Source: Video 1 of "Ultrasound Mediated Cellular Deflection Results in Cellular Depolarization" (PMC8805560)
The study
The authors use high-speed digital holographic microscopy, patch-clamp recording and a mathematical model to study how ultrasound acts on cultured HEK293 cells and rat primary neurons.

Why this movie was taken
It is the HEK293 example of the holographic recordings. Cells grow on a coated coverslip in a perfusion chamber at 37 °C, with a 6.72 MHz transducer about 2 mm below. No fluorescent marker is described; the images are phase images reconstructed from light transmitted through the sample, used to measure the cell's surface profile. The colour scale is not stated. The recording covers 100 ms: 25 ms without stimulus, 50 ms of ultrasound, then 25 ms without. The camera ran at 40,000 frames per second, so playback is greatly slowed; the real interval between movie frames is not stated. The microscope field was 60.5 × 60.5 µm; any crop in the movie is not stated. The first and last frames appear to be title or end graphics, not microscopy.

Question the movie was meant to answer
Does the cell's surface profile change during the recording, and if so when, where and by how much?

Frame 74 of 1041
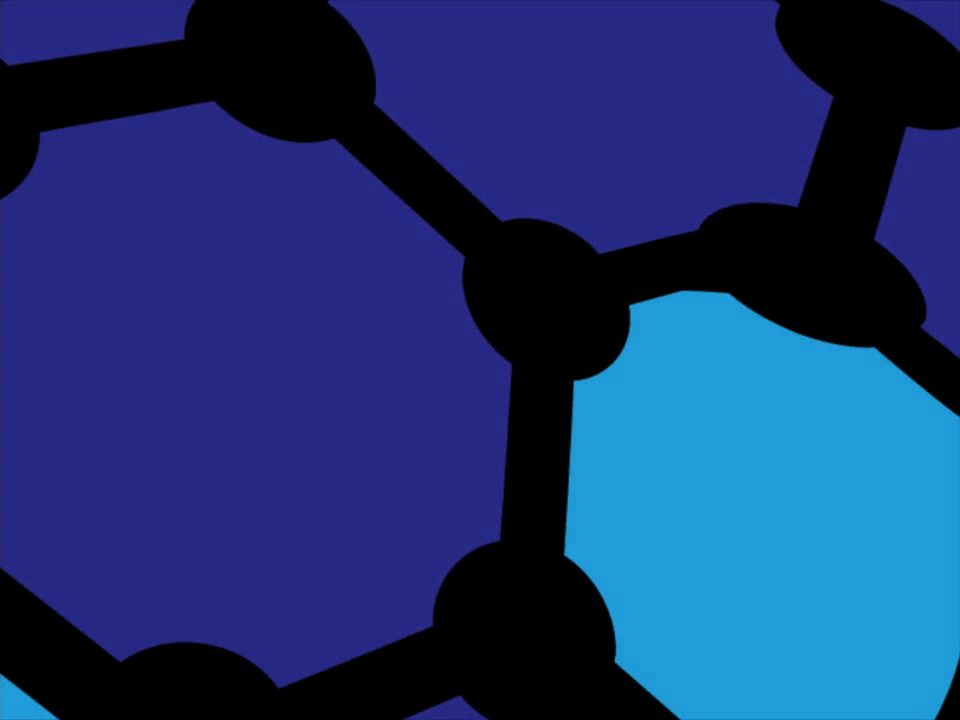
The system is a cultured HEK293 cell, a human embryonic kidney-derived line that grips its coated coverslip through adhesions. Its plasma membrane is tethered to a thin actin cortex, which resists bending and stretch over a soft, water-rich cytoplasm and a stiffer nucleus. Such cells are usually thickest over the nucleus and thin toward their spread edges. Left alone, a cell should barely change shape in 100 ms, since crawling and cortical remodelling take seconds to minutes.

The experiment asks whether 50 ms of ultrasound moves that surface. One 6.72 MHz cycle lasts about 0.15 µs against 25 µs per camera frame, so individual oscillations cannot be followed, but a sustained push from radiation force or streaming could be. Deformation could alter membrane tension and, in turn, stretch-sensitive channels or capacitance; this movie records neither. Phase reports thickness multiplied by the refractive-index difference between cell and medium, so heating or movement of the coverslip could also alter it.

The cell's state cannot be read yet: the linked, flat-filled shapes here are evidently part of the opening graphic, not cells and their junctions. The resting profile must come from the pre-stimulus frames.

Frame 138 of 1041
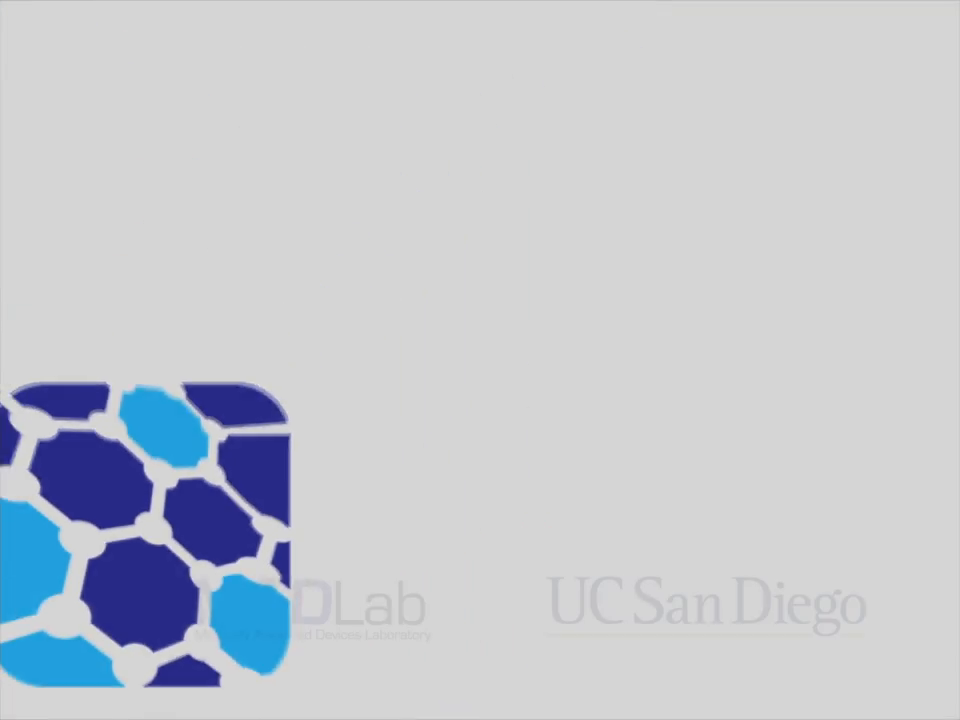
No cell has been shown yet, so this interval says nothing about how HEK293 cells behave. The linked shapes pull back to become the emblem of a laboratory title card beside a university name, which confirms the earlier reading that they are artwork rather than cells or junctions. Their shrinking and the brightening background are animation, not a cell rounding up or a change in phase.

The 100 ms recording has therefore not visibly begun, and title frames should not be counted toward the 25 ms rest before ultrasound. When the cell appears, its unstimulated frames will matter for more than its resting shape: thermally and actively driven membrane flickering, together with phase noise, sets how large a surface shift must be before it can be credited to ultrasound.

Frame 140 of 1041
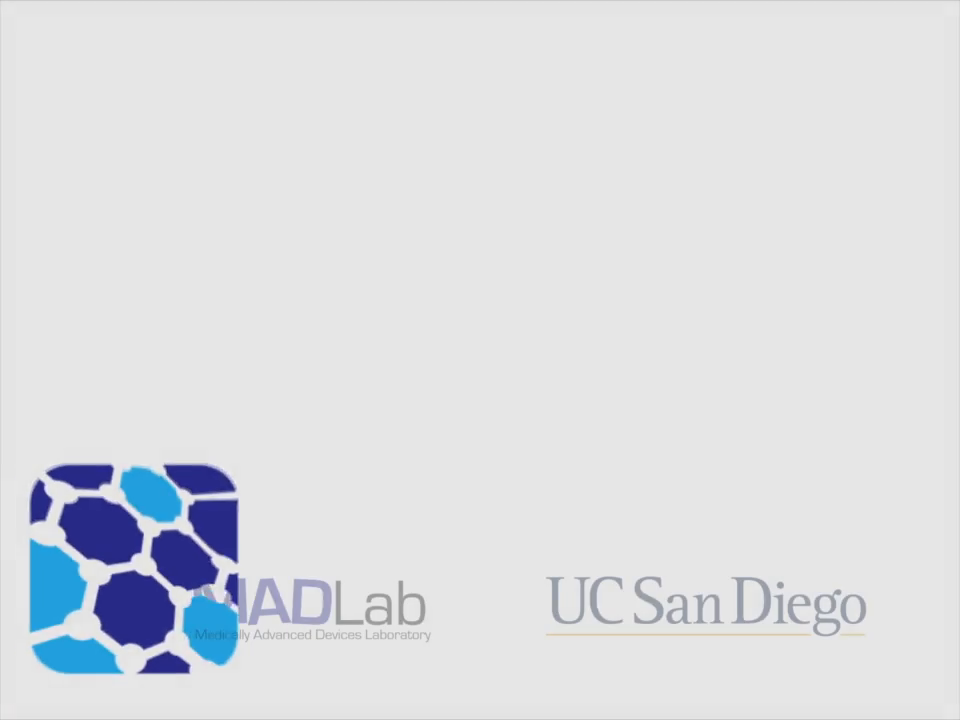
The HEK293 cell is still off screen, so this interval carries no information about its membrane, cortex or response to ultrasound. Only the laboratory title card changes, its emblem shrinking further as the lettering fades in, and neither the resting profile nor the stimulus period can be placed yet.

Once the cell appears, the time course of any surface shift may help separate causes. A passive push on the membrane and cortex should begin with the ultrasound, settle as elastic resistance and viscous drag balance the load, and relax after it stops. Heating would more probably build through the 50 ms and fade gradually, while coverslip movement should shift cell and bare background together. These are expectations, not observations.

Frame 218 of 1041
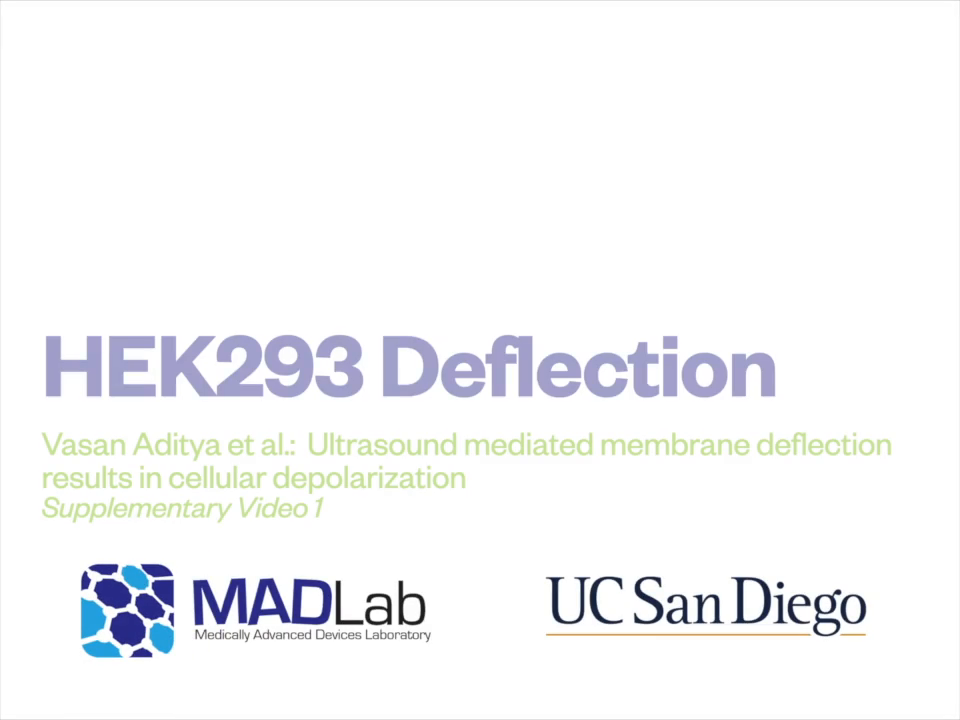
The HEK293 cell has still not appeared, so nothing about its resting profile or its response to ultrasound can be read. The card now names HEK293 deflection and states the authors' conclusion, that membrane deflection depolarizes cells. That is a claim to test, not an observation, and this phase recording can address only the deflection half.

The proposed link is physically plausible. A membrane stores charge in proportion to its area, so if deflection draws out slack membrane or slightly stretches the bilayer, capacitance rises. Until ions redistribute, the same charge then gives a smaller voltage, moving a negative resting potential toward zero. Stretch-gated cation channels are an alternative route; HEK293 cells are known from other work to express some Piezo1. A surface shift here could fit either route, so separating them would need the electrical recordings and channel controls.

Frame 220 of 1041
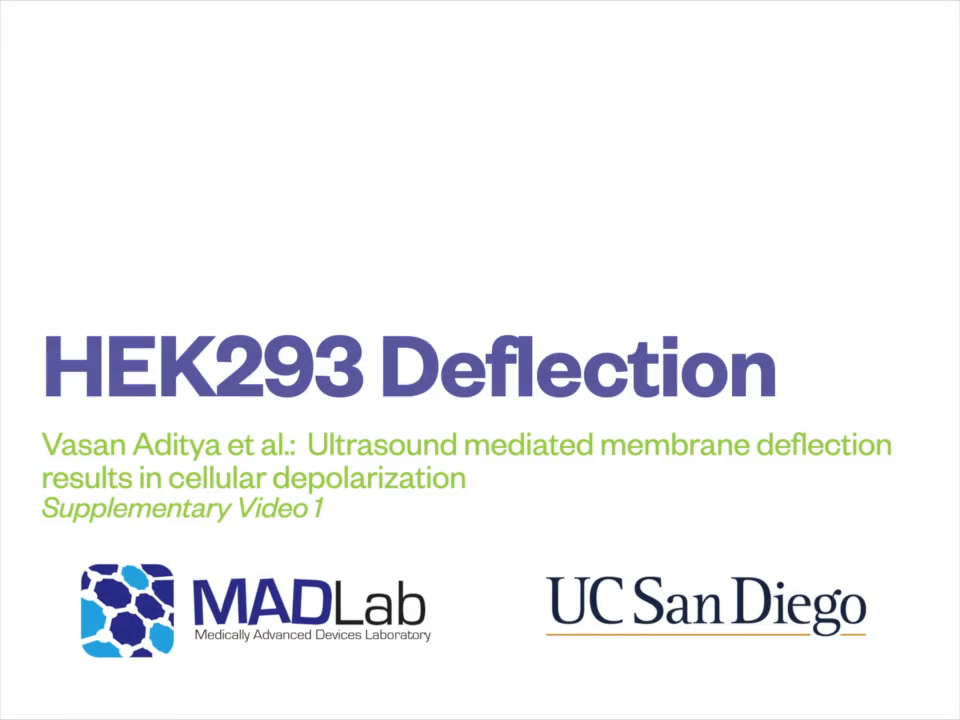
The HEK293 cell is still hidden behind the title card, whose lettering only darkens to full strength, so its membrane has shown neither a resting profile nor a response.

One earlier point needs correcting: merely unfolding slack membrane should add little capacitance, because folded membrane exposed to the bath already stores charge. A real rise needs the bilayer to stretch and thin, or new membrane to be added. From other work, bilayers tolerate only a few percent area stretch before rupturing, so a large surface shift could mostly be unfolding and need not mean a proportionate depolarization.

Where the profile moves will therefore matter. Over 100 ms the cell's volume should stay nearly constant, so a true dip in one region should probably be balanced by a rise elsewhere. A phase change of one sign across the whole cell would instead favour a refractive-index or focus change.

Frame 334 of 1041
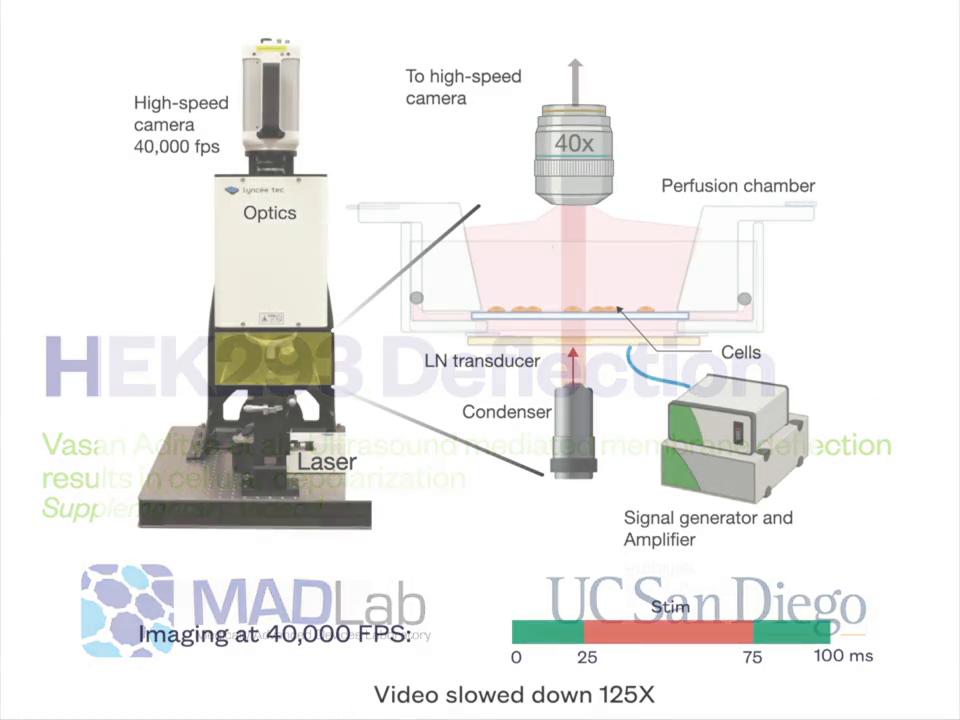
The HEK293 cell is still not shown, but the apparatus diagram now fading in sets out the mechanics it will face. It draws the cells as low domes on the coverslip, the basal side held and the upper membrane and cortex facing the medium, with the transducer beneath. The upper surface should therefore be freest to deflect. At 6.72 MHz the wavelength in water is about 0.22 mm, far larger than a cell, so pressure should be nearly uniform across it. A sustained shape change would more likely come from radiation force, streaming or coverslip flexing.

Light passes through along the same axis, which corrects an earlier note: raising the coverslip and cell together mainly changes focus, because total optical path barely alters.

The stimulus bar confirms ultrasound from 25 to 75 ms. Slowed 125-fold, the 100 ms should play for about 12.5 s.

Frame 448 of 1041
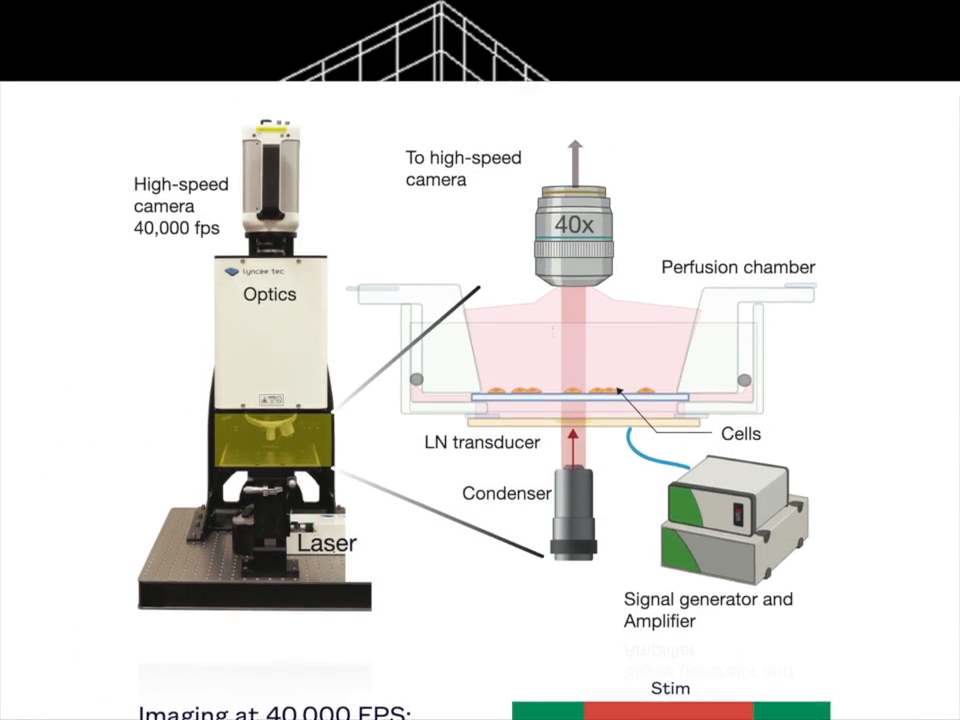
The HEK293 cell has still not appeared, so its membrane and cortex have shown neither a resting shape nor a response. The apparatus diagram holds steady and then slides away, and the corner of an empty three-dimensional grid comes in behind it. The cell will therefore probably be shown as a surface plot, with phase converted to height.

That matters for reading its mechanics. Such a conversion usually assumes one refractive index for the whole cell, although nucleus and cytoplasm differ, so a peak need not be pure height. A stretched vertical axis could also make a soft, shallow dome look steep and a small membrane deflection look dramatic.

If playback is about 30 frames per second, 125-fold slowing means roughly 0.27 ms per movie frame. A millisecond-scale viscoelastic onset or recovery should then be visible, but faster membrane motion would be missed.

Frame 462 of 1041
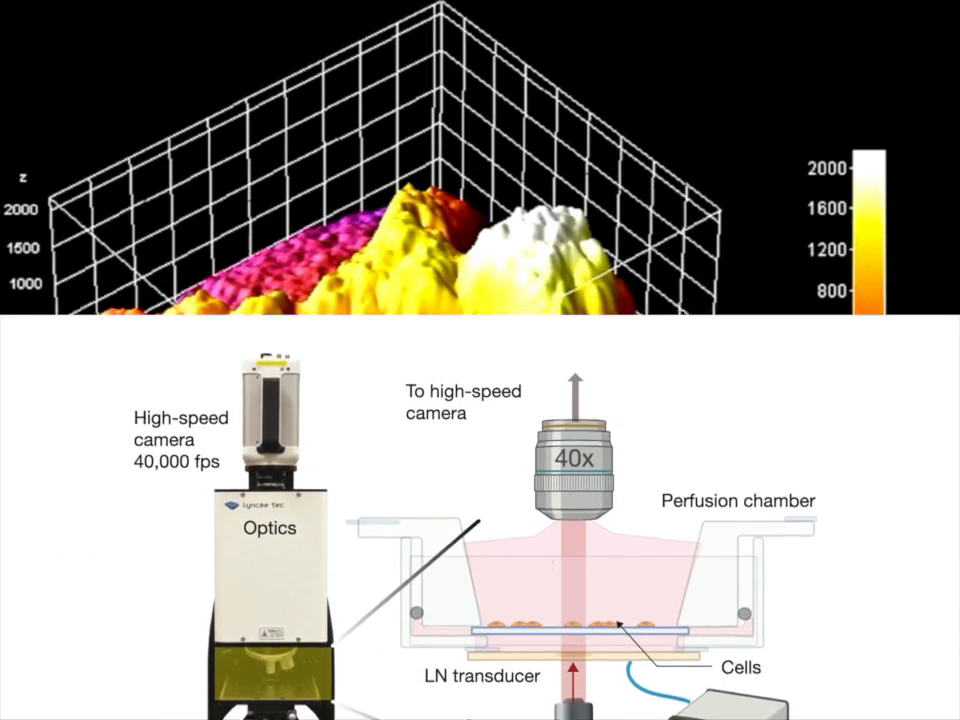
The HEK293 surface now comes into view at last, as a landscape of two high regions split by a notch. One summit reaches the top of the scale, near 2000, and a slightly lower ridge beside it falls away toward a lower, granular area. The peaks probably mark where nucleus and surrounding cytoplasm are thickest, but the notch could separate two neighbouring cells or two lobes of one.

The units are not shown. If they are nanometres, the relief is about 2 µm, low for a HEK293 cell, so the values may be optical path rather than true height. Across a field tens of micrometres wide, these cliffs would then be gentle slopes, with the vertical axis stretched as suspected.

The small bumps could be membrane folds and microvilli, or phase noise, especially if the granular area is bare coverslip. The uncovered tops show no clear shape change; the diagram is simply sliding off them, so no response can be claimed.

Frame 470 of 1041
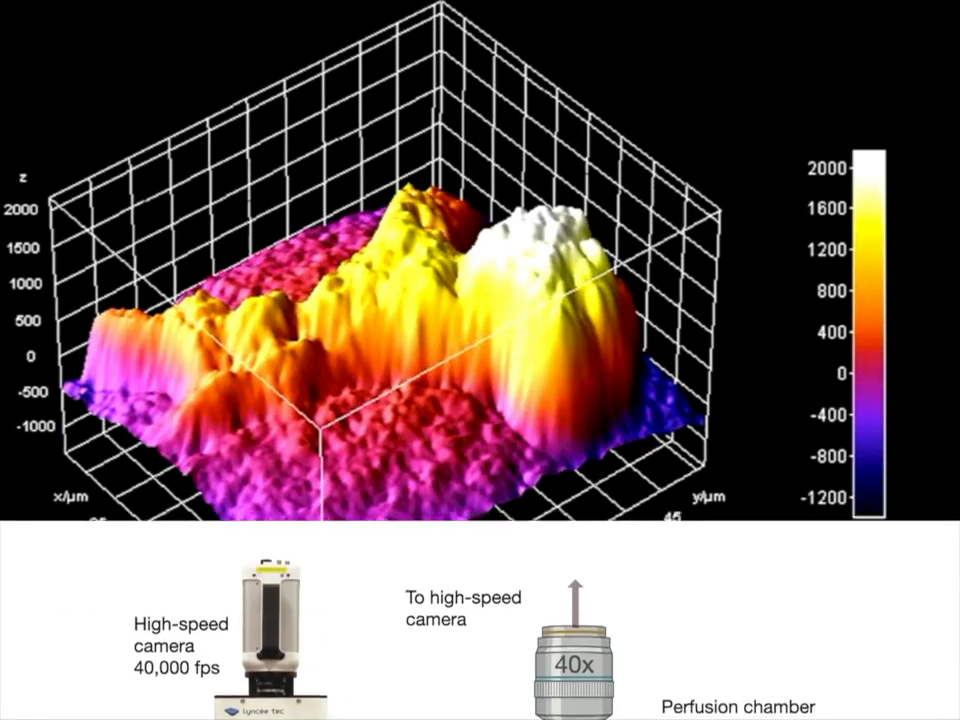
The HEK293 material now shows its whole layout but no movement: the dome and ridge hold their outlines while the diagram uncovers their flanks. The saddle between them stays well above the surrounding ground, so they are joined or pressed together, still either one lobed cell or two touching neighbours. Lower knobs continue the ridge, probably thinner spread cytoplasm or another cell.

Granular ground lies on both sides, probably bare coverslip, though a very thin lamella could look similar. If it is bare, its roughness gives a rough idea of phase noise, and similar bumps on the cell need not be microvilli. The ground also varies from about zero to −800, too uneven for a flat coverslip and probably residual background phase.

Zero is therefore not the coverslip, so the earlier 2 µm relief is better taken as roughly 2.5 µm above the local base, if the units are nanometres. Any deflection should likewise be judged against nearby ground.

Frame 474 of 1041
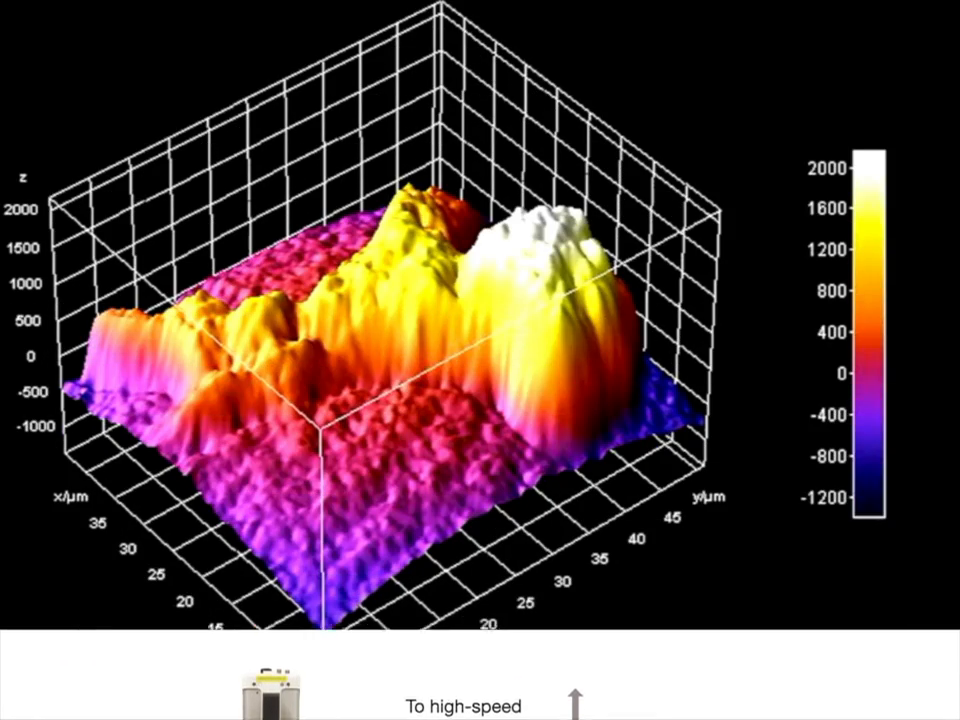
The HEK293 material still shows no movement: the dome, saddle and ridge keep their shapes as the last flanks and near ground are uncovered. The lateral axes put the dome at very roughly 15-20 µm across, about right for one adherent HEK293 cell, so the notch more probably separates two touching cells, though a lobed cell remains possible.

If height is in nanometres, the vertical axis is stretched roughly tenfold. An earlier suggestion looks wrong: 2.5 µm of optical path, with a typical cell-medium index difference of 0.03-0.04, would require a cell over 60 µm thick, so the scale is more likely a converted height.

Even the fine granules look unchanged. Membrane flicker and random phase noise should vary between camera frames, so this is probably a held image, or the texture is largely fixed background. It therefore cannot yet show how stable the resting membrane is.

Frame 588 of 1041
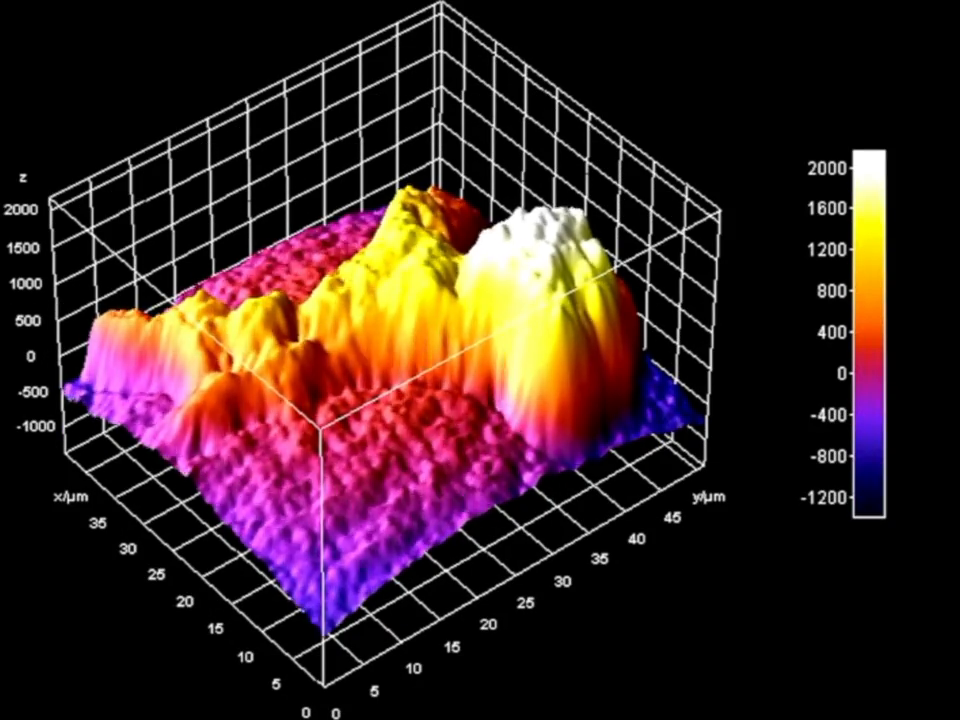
The HEK293 cells are holding their shape, as expected of a surface braced by its cortex and adhesions over tens of milliseconds. The dome's summit line stays within about 3 scale units of its mean, averaged across the summit, and the ridge is about as steady, with no dip at the tops or compensating bulge on the flanks.

The surface is first a held image; from about frame 504 it flickers, so the recording is running. Most of the granular pattern nevertheless stays in place, on the ground as well as on the cells. Those granules are therefore mainly a fixed phase background, with only a small changing part that could be noise or membrane undulation.

If heights are in nanometres, a shift of the whole summit by some 10-20 nm would stand out against this steadiness, although a much larger change confined to one small spot might not. At the assumed playback rate the live part spans about 23 ms, so it should lie within the rest period, and no stimulus marker contradicts that. It therefore serves as the baseline.

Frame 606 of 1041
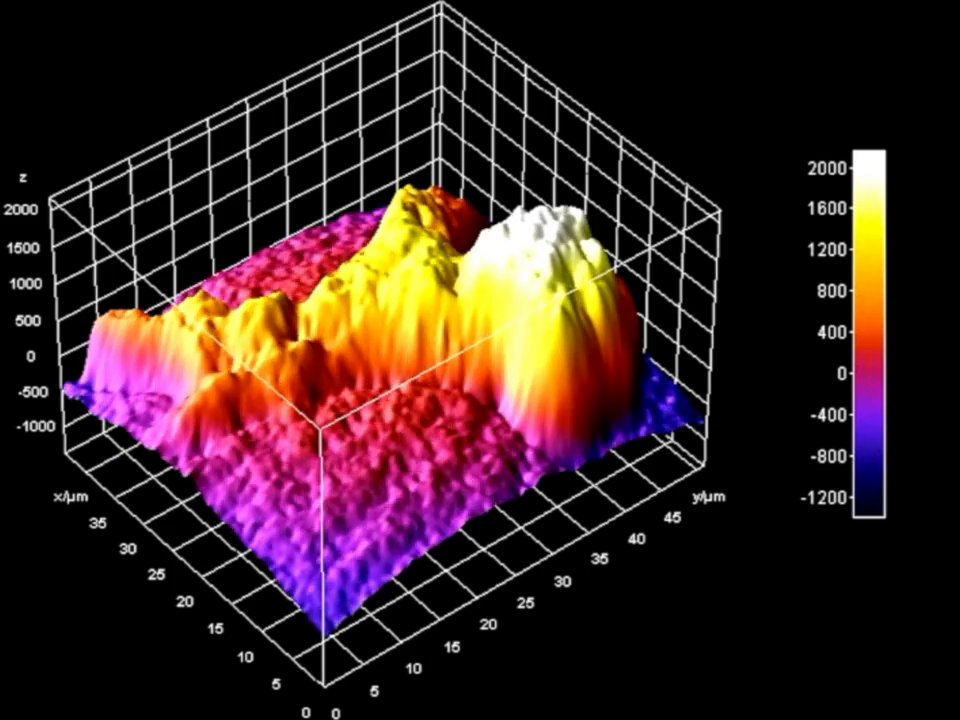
The HEK293 cells still show no clear deflection. The dome, ridge and saddle between them keep their heights within the small baseline flicker, and the flanks neither bulge nor retract. At the assumed playback rate this interval runs from about 23 to 28 ms of the recording, so the scheduled 25 ms onset should fall in or close to it. Either sound has not started, or the movement it causes is still too small to see.

The knobs along the lower ridge persist, but so does most of the granular pattern on the surrounding ground. Persistence therefore does not distinguish real thickness differences in cytoplasm or organelles from fixed phase background. What it does show is that cells and ground are both mechanically and optically quiet just before any response, which makes a later shift on either one easier to recognise.

